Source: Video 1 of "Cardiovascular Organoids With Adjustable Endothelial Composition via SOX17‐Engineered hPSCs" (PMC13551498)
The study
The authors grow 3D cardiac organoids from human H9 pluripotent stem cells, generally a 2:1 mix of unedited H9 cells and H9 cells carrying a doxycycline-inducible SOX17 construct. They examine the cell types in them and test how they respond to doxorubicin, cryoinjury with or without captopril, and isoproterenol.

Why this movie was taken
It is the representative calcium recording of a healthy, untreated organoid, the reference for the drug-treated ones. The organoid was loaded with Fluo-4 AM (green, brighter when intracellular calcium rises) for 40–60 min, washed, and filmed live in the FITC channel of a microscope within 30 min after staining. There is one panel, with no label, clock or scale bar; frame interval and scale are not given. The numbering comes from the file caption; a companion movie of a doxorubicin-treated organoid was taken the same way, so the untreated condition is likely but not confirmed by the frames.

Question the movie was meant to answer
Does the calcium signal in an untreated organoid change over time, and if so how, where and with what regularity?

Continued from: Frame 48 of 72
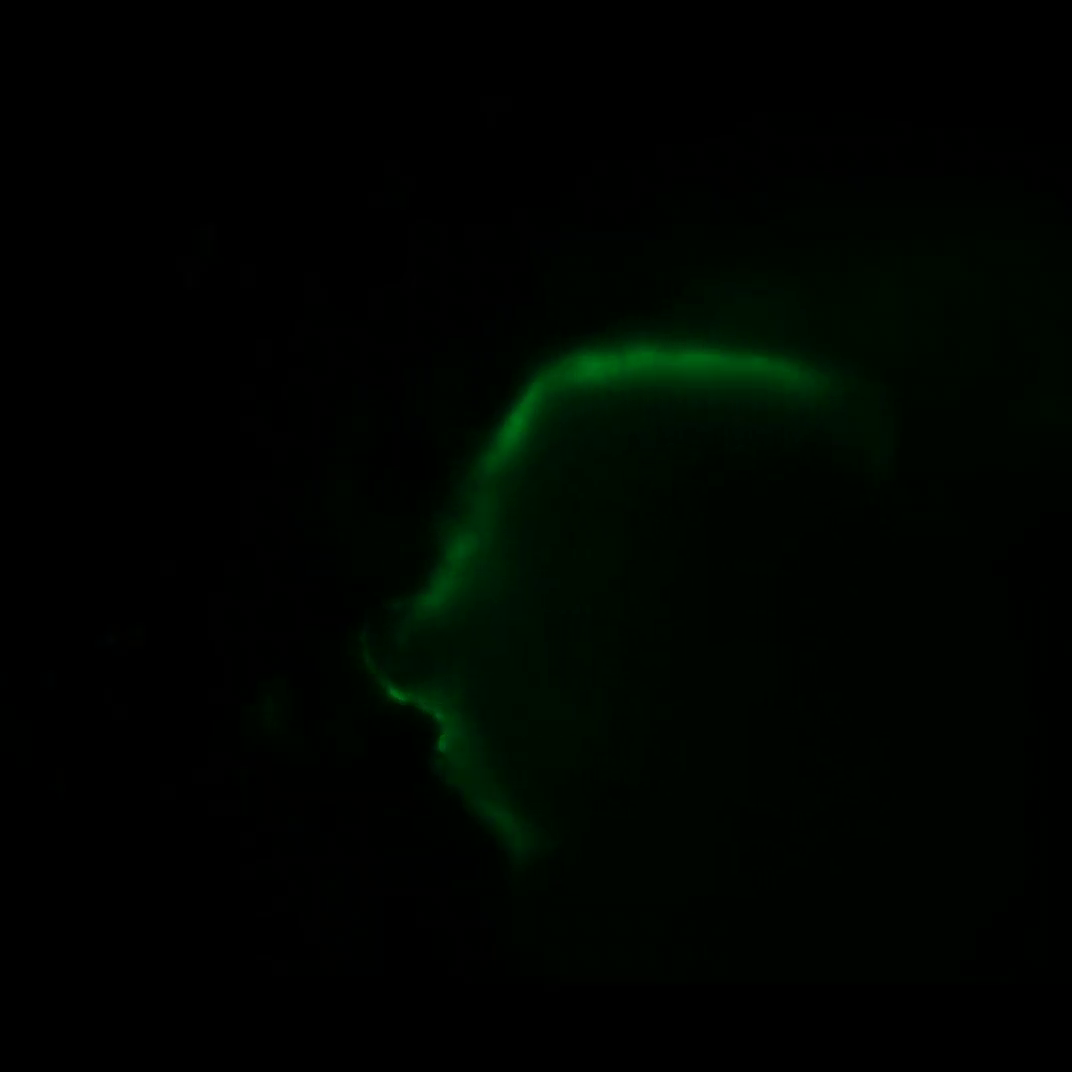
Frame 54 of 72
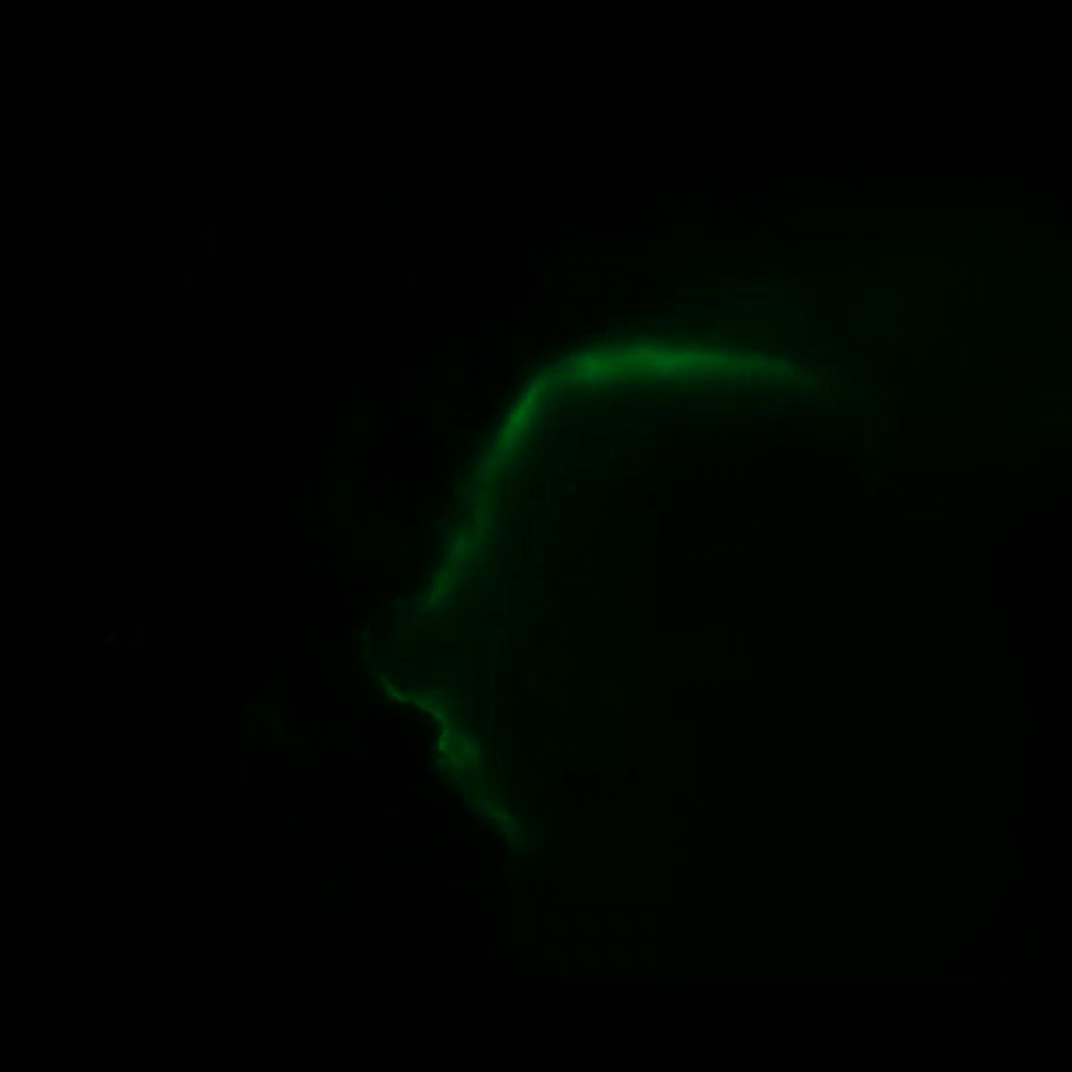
The organoid completes the upstroke it began from the deep trough and is now clearing calcium again. Fluo-4 signal rises along the arc to a peak near frame 50, stays high at 51, then falls steadily through 54 as SERCA and the exchanger probably outpace release. The peak is back near the height of the first beat, well below the two stacked ones. Peaks now fall near frames 9 to 10, 22, 30, 37 to 38 and 50, so another roughly 12-frame cycle follows two of about 8, in keeping with a pacemaker that varies between beats.

The far end is already dimming at frame 51 while the middle patch stays bright, supporting an earlier turn to recovery there. The flank has lost as large a share of its signal as the middle of the arc by frame 54, so it shows no sign of clearing calcium more slowly.

The sharp indentation edge barely rose with this beat, while the arc doubled, and then nearly halves by frame 54, to about its frame 22 level. Its slow brightening, which built up over the two early beats, has thus largely gone. The tissue just behind it gains texture as it fades, so slight movement through focus could contribute.

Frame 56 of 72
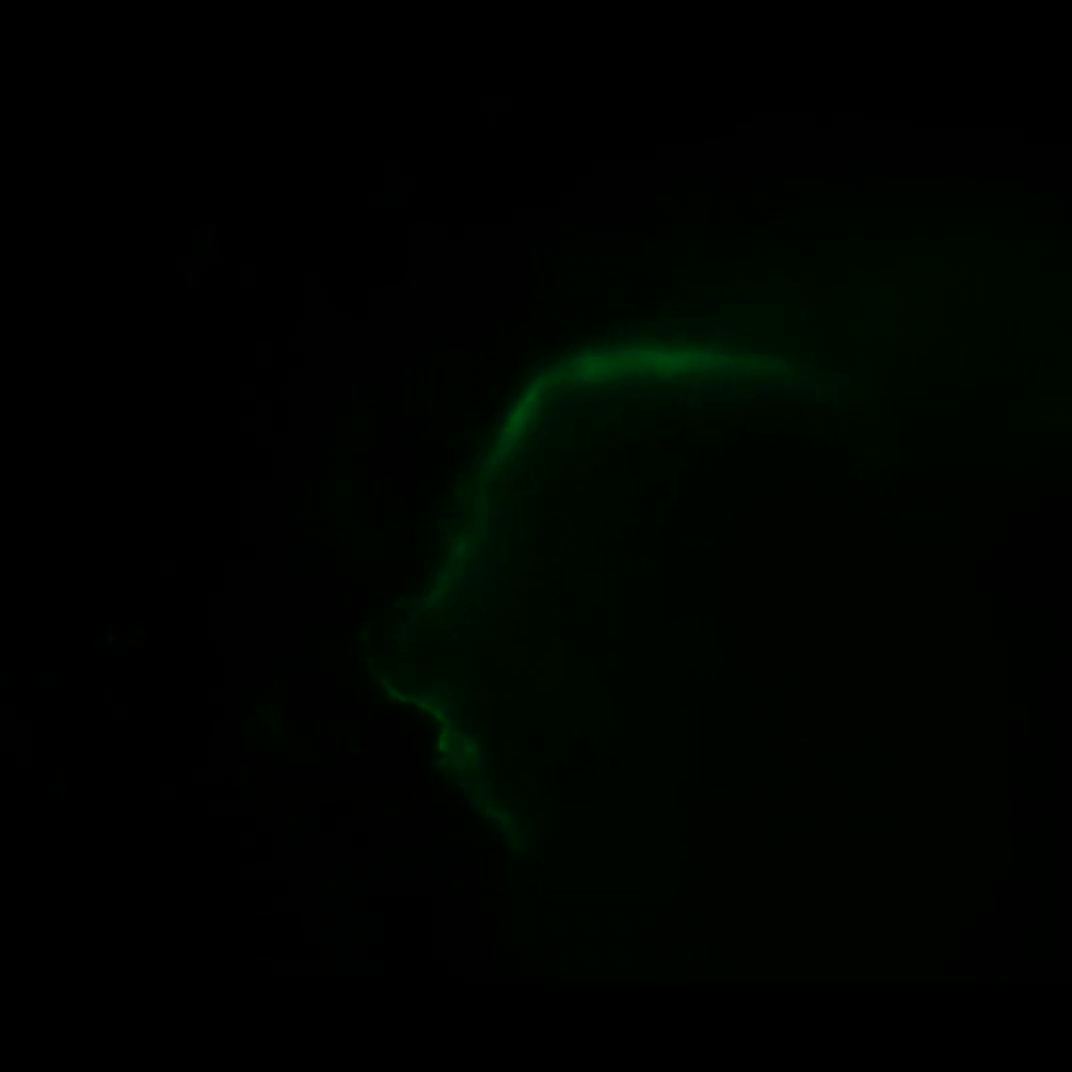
The organoid keeps moving calcium out of its cytosol, and no new release interrupts it. Fluo-4 signal falls at frame 55 and again at 56 along the arc, the flank and the tissue below the indentation, so this decline has run about six frames from the frame 50 peak. That resembles the long recoveries more than the two cut short by early beats, and SERCA and the exchanger appear to work as effectively as before. With about 10 frames since the last low and no clear levelling yet, the trough may still lie ahead.

The shoulder end of the flank now stands out almost as much as the arc patches, while the lower flank and far end fade into near darkness, so recovery or resting signal differs along the rim. The sharp indentation edge returns to about the level it had at the low of frames 17 to 18, so its slow extra signal is gone. Cells there may have held calcium for longer through the early beats; a temporary change of focus would look similar.

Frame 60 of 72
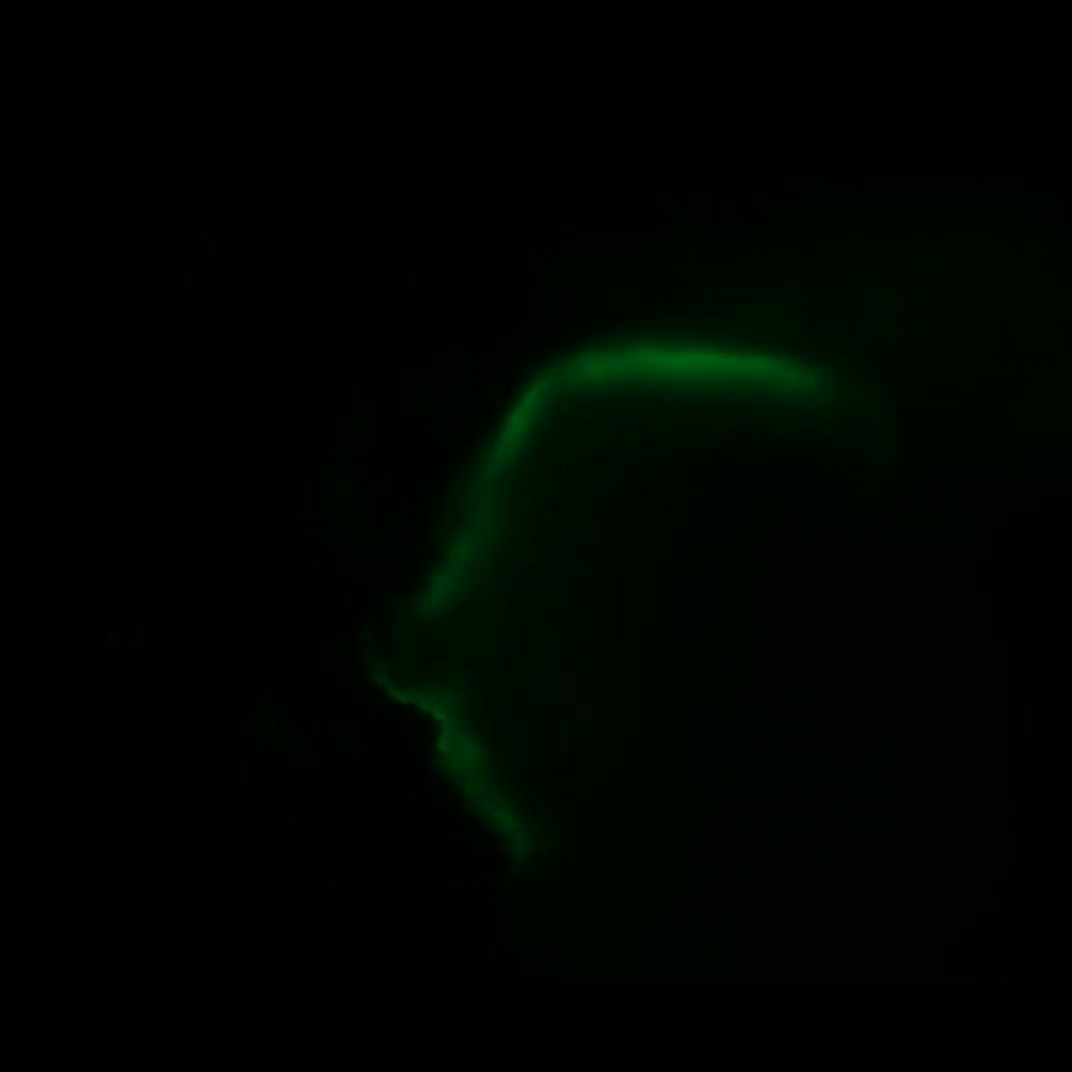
The organoid ends another long recovery and fires again. Fluo-4 signal reaches its low at frames 57 to 58, then rises at 59 and strongly by 60 in the arc, flank and tissue below the indentation. The two low frames are almost identical, which may be a repeated frame, so they do not show that calcium had settled at a resting balance. This trough comes about 11 to 12 frames after the last, making two consecutive long cycles after two shorter ones; the tissue may have returned to a slower pace, but a third is needed to tell.

The middle and far end of the arc gain most, overtaking the near patch, and the far end and the lower tip below the indentation again run about half a frame ahead of the shoulder. The sharp indentation edge brightens by about a third while the middle of the arc nearly doubles, much as in the first beat. Fine texture there and in the tissue below it softens during the rise. Slight contraction through focus could do that, but so could diffuse light from active deeper cells, because the outline barely moves.

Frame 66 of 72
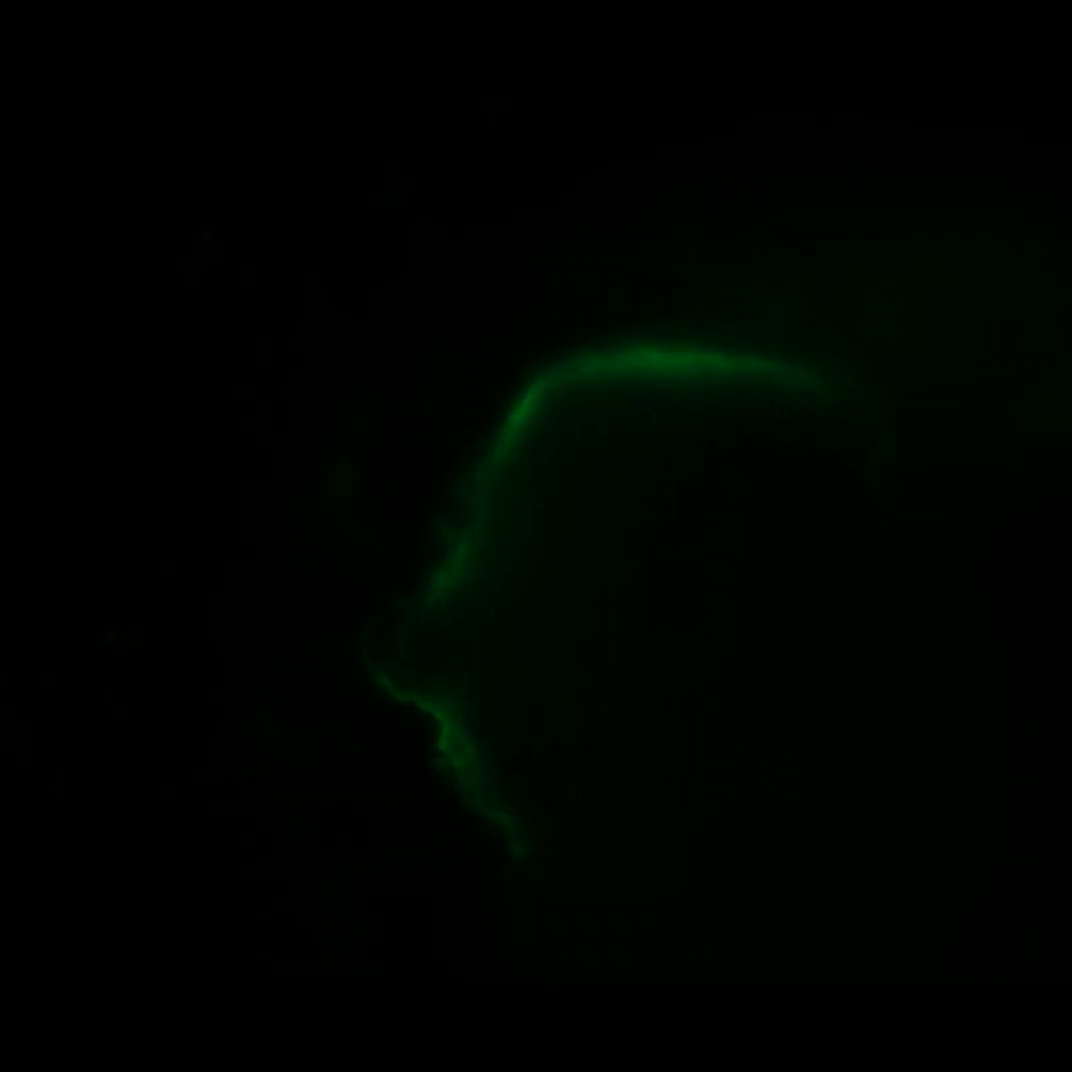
The organoid crests its transient and moves into recovery. Fluo-4 signal in the arc peaks near frames 61 to 62, then falls with each frame through 66, as SERCA and the exchanger probably outpace release. This peak follows the last by about 11 to 12 frames, consistent with the two long trough-to-trough cycles, though it describes the same beats and is not a third one. It is about 15% lower than the first peak in the middle of the arc, which one beat cannot separate from normal variation or mild bleaching. No early re-firing has cut in, and recovery has already outlasted the two short ones; a third long cycle would put the next low near frames 69 to 70.

The far end dims by frames 62 to 63 while the middle patch and shoulder stay bright, again suggesting earlier recovery there. The lower flank loses almost a third of its peak signal by frame 66, close to the arc, while the shoulder loses only a fifth. Fine texture softened during the rise and returns at the indentation edge and below it as calcium falls. That would fit relaxation after a small contraction, but fading of diffuse light would also sharpen it, and no clear displacement goes with it.

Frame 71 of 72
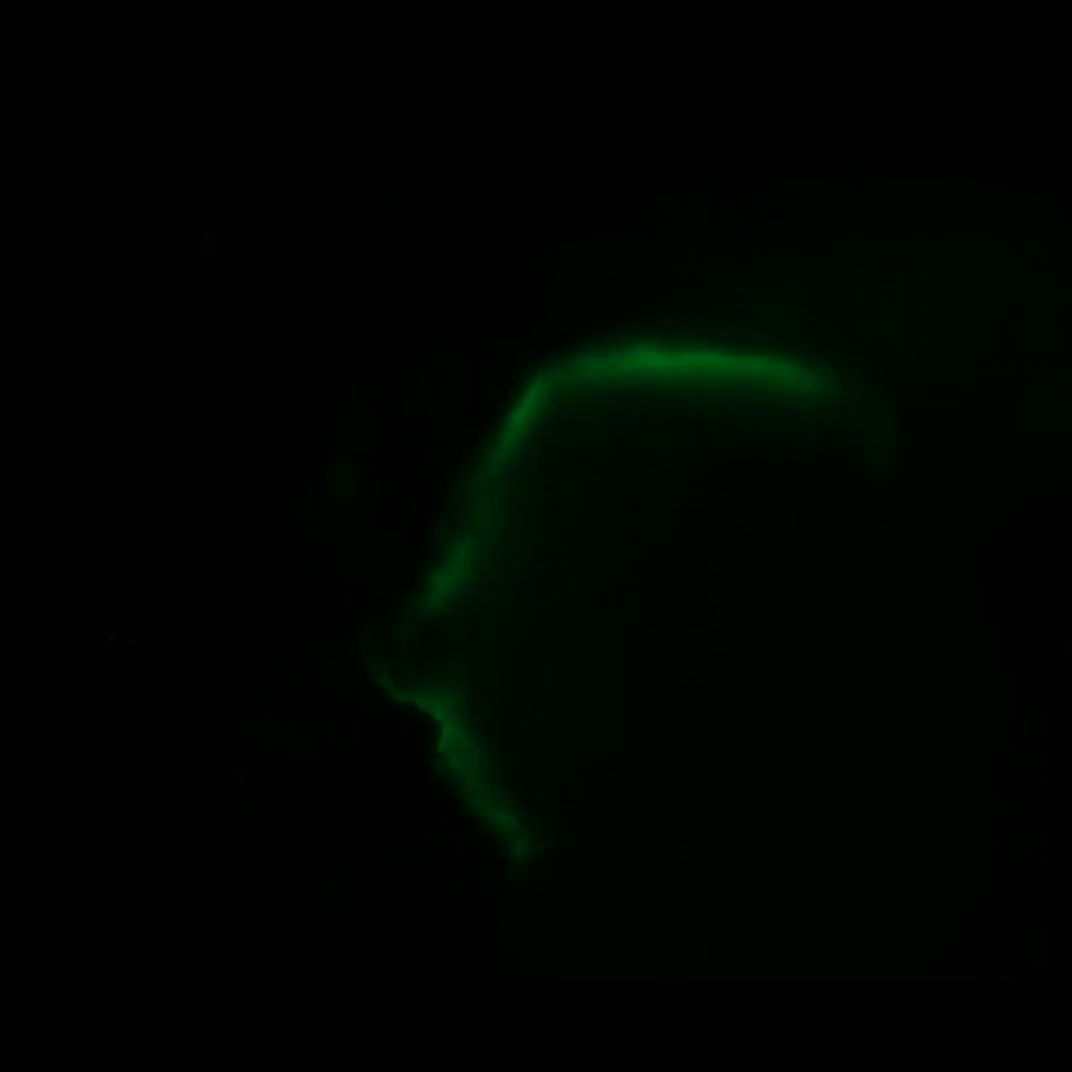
The organoid completes a third consecutive long cycle and fires again. Fluo-4 falls to a low around frames 68 to 69, then rises along the arc, flank and tissue below the indentation at 70 and strongly at 71, with no peak yet. The low comes about 11 frames after the last, close to the prediction.

Of six complete trough-to-trough cycles, four last about 11 to 12 frames and two are shorter. My picture of pacing that varies from beat to beat was therefore too loose: a fairly steady rhythm interrupted by two early beats fits better. The later beats do not return to the original 12-frame schedule, so the early ones probably reset the pacemaker, though uneven frame timing could mimic this.

The far end and the lower tip below the indentation again gain most, and the shoulder least, as in every earlier beat. The beat therefore probably follows the same path, or meets the same regional differences in calcium release, each time. The indentation edge again loses fine texture as calcium rises, which fits slight contraction or added diffuse light. The strong late upstroke gives no sign that calcium release is running down.

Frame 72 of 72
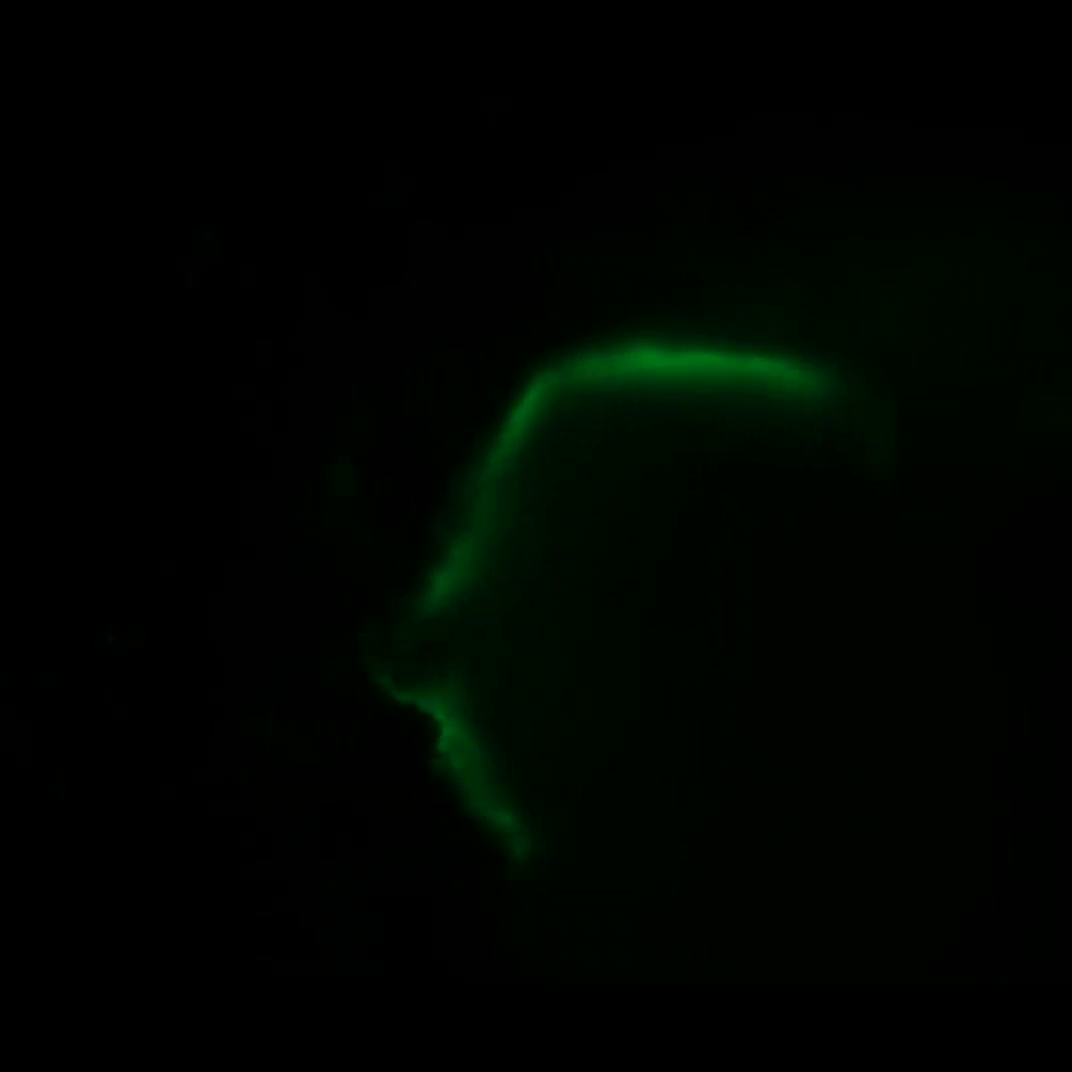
The organoid is still loading calcium into its cytosol as the recording ends, about three frames into this upstroke. Fluo-4 signal rises again along the whole arc, most in its middle, and fills in the flank between the shoulder and its lower part, while tissue below the indentation gains less. Release from the sarcoplasmic reticulum therefore probably still outpaces SERCA and the exchanger. Most earlier rises lasted three to four frames, so the peak should be close, but it is not recorded. The faint tissue beyond the far end barely changes in this step, consistent with its levelling off early, though its signal is too weak to be sure.

Across the movie, the visible rim cycles calcium repeatedly and within about a frame: six completed peaks and this unfinished rise, mostly 11 to 12 frames apart, with two shorter cycles in which calcium stacked up to about 1.7 times the first peak. The far end and the lower tip lead and the shoulder between them lags, beat after beat. This supports coupled, spontaneously active cardiomyocytes with imperfect regularity. Without a frame interval, the beat rate stays unknown, and the dark interior remains untested.

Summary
This organoid, identified by its caption as healthy, behaves as a spontaneously active, well-coupled cardiac tissue. In stem-cell-derived cardiomyocytes, calcium entry triggers sarcoplasmic reticulum release and SERCA refills the store [PMC3069979]; the sodium-calcium exchanger and gap junctions are known partners. Fluo-4 reports only cytosolic calcium, so these steps are inferred. The recording opens during a decline that ends at frames 5–6. Six complete transients follow, peaking near frames 9–10, 22, 30, 37–38, 50 and 61–62, and a seventh is still rising at frame 72. Most rises take three to four frames, the third about six; uninterrupted recoveries take seven to eight. The second and third recoveries were cut short near frames 24–25 and 34, so calcium stacked to about 1.7 times the first peak. From frame 46 the tissue returned to long cycles. All visible regions join each beat within about a frame, but the far end of the arc and the lower tip below the indentation lead and the shoulder between them lags. Fine texture softens with each rise, yet the outline barely moves, so contraction is not clearly shown. The interior stayed dark, probably from poor dye penetration or a less viable core.

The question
The movie answers it partly. Calcium clearly rises and falls repeatedly: in uninterrupted beats the signal roughly doubles in the mid arc and reaches over two and a half times its low at the far end. Diffuse light outside the rim drifts down by only about 7% and does not follow the beats, so illumination does not cause them and bleaching is minor. Timing is mostly regular: lows near frames 5–6, 17–18, 24–25, 34, 46, 57–58 and 68–69 give four cycles of about 11–12 frames and two shorter ones of about 7 and 10. Without a frame interval, beat rate cannot be given; some low frames are almost identical and may be repeats, which could shift an interval by about a frame. In the companion doxorubicin movie a rim region changes by only about 3% per event, with one small patch flaring by about 40%, which matches the reduced amplitude its caption states; one organoid each cannot establish the effect. Interior activity, the beat's origin and variation among untreated organoids remain open.

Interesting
First, two early beats interrupt the rhythm, later beats do not return to the original schedule, and calcium stacks meanwhile. The first early beat adds as much mid-arc signal as a normal one, the second only about 40%. Clearance is not slower: after the stacked beats the mid arc again loses half its elevation in about 3.5 frames, as in the other long recoveries. Early firing onto uncleared calcium therefore explains the high signal better than failing pumps. The beats may come from a competing focus or spontaneous calcium release, and may reset the pacemaker. I am confident they occurred, but not of their cause. Timestamped voltage and calcium imaging with ryanodine-receptor or pacemaker-current block would test this.

Second, both visible ends of the rim reach half their own rise about half a frame to nearly two frames before the shoulder in all six beats, with a smooth gradient between. A wave reaching the rim from unseen tissue by two routes would give this; so would regional differences in calcium handling. Confidence in the order is good, in the cause low. High-speed mapping with contraction blocked, then staining for cardiomyocyte subtypes and SOX17-lineage cells, would help.

Third, the sharp indentation edge carries a slow rise, about fourfold, from near frame 26 to a maximum near 40, back to its earlier level by 56, out of step with the beats. Sustained calcium in non-beating cells there could explain it, as could a temporary change of focus. Confidence is low to moderate. Confocal imaging of the edge with a ratiometric dye and cell-type staining would test it.

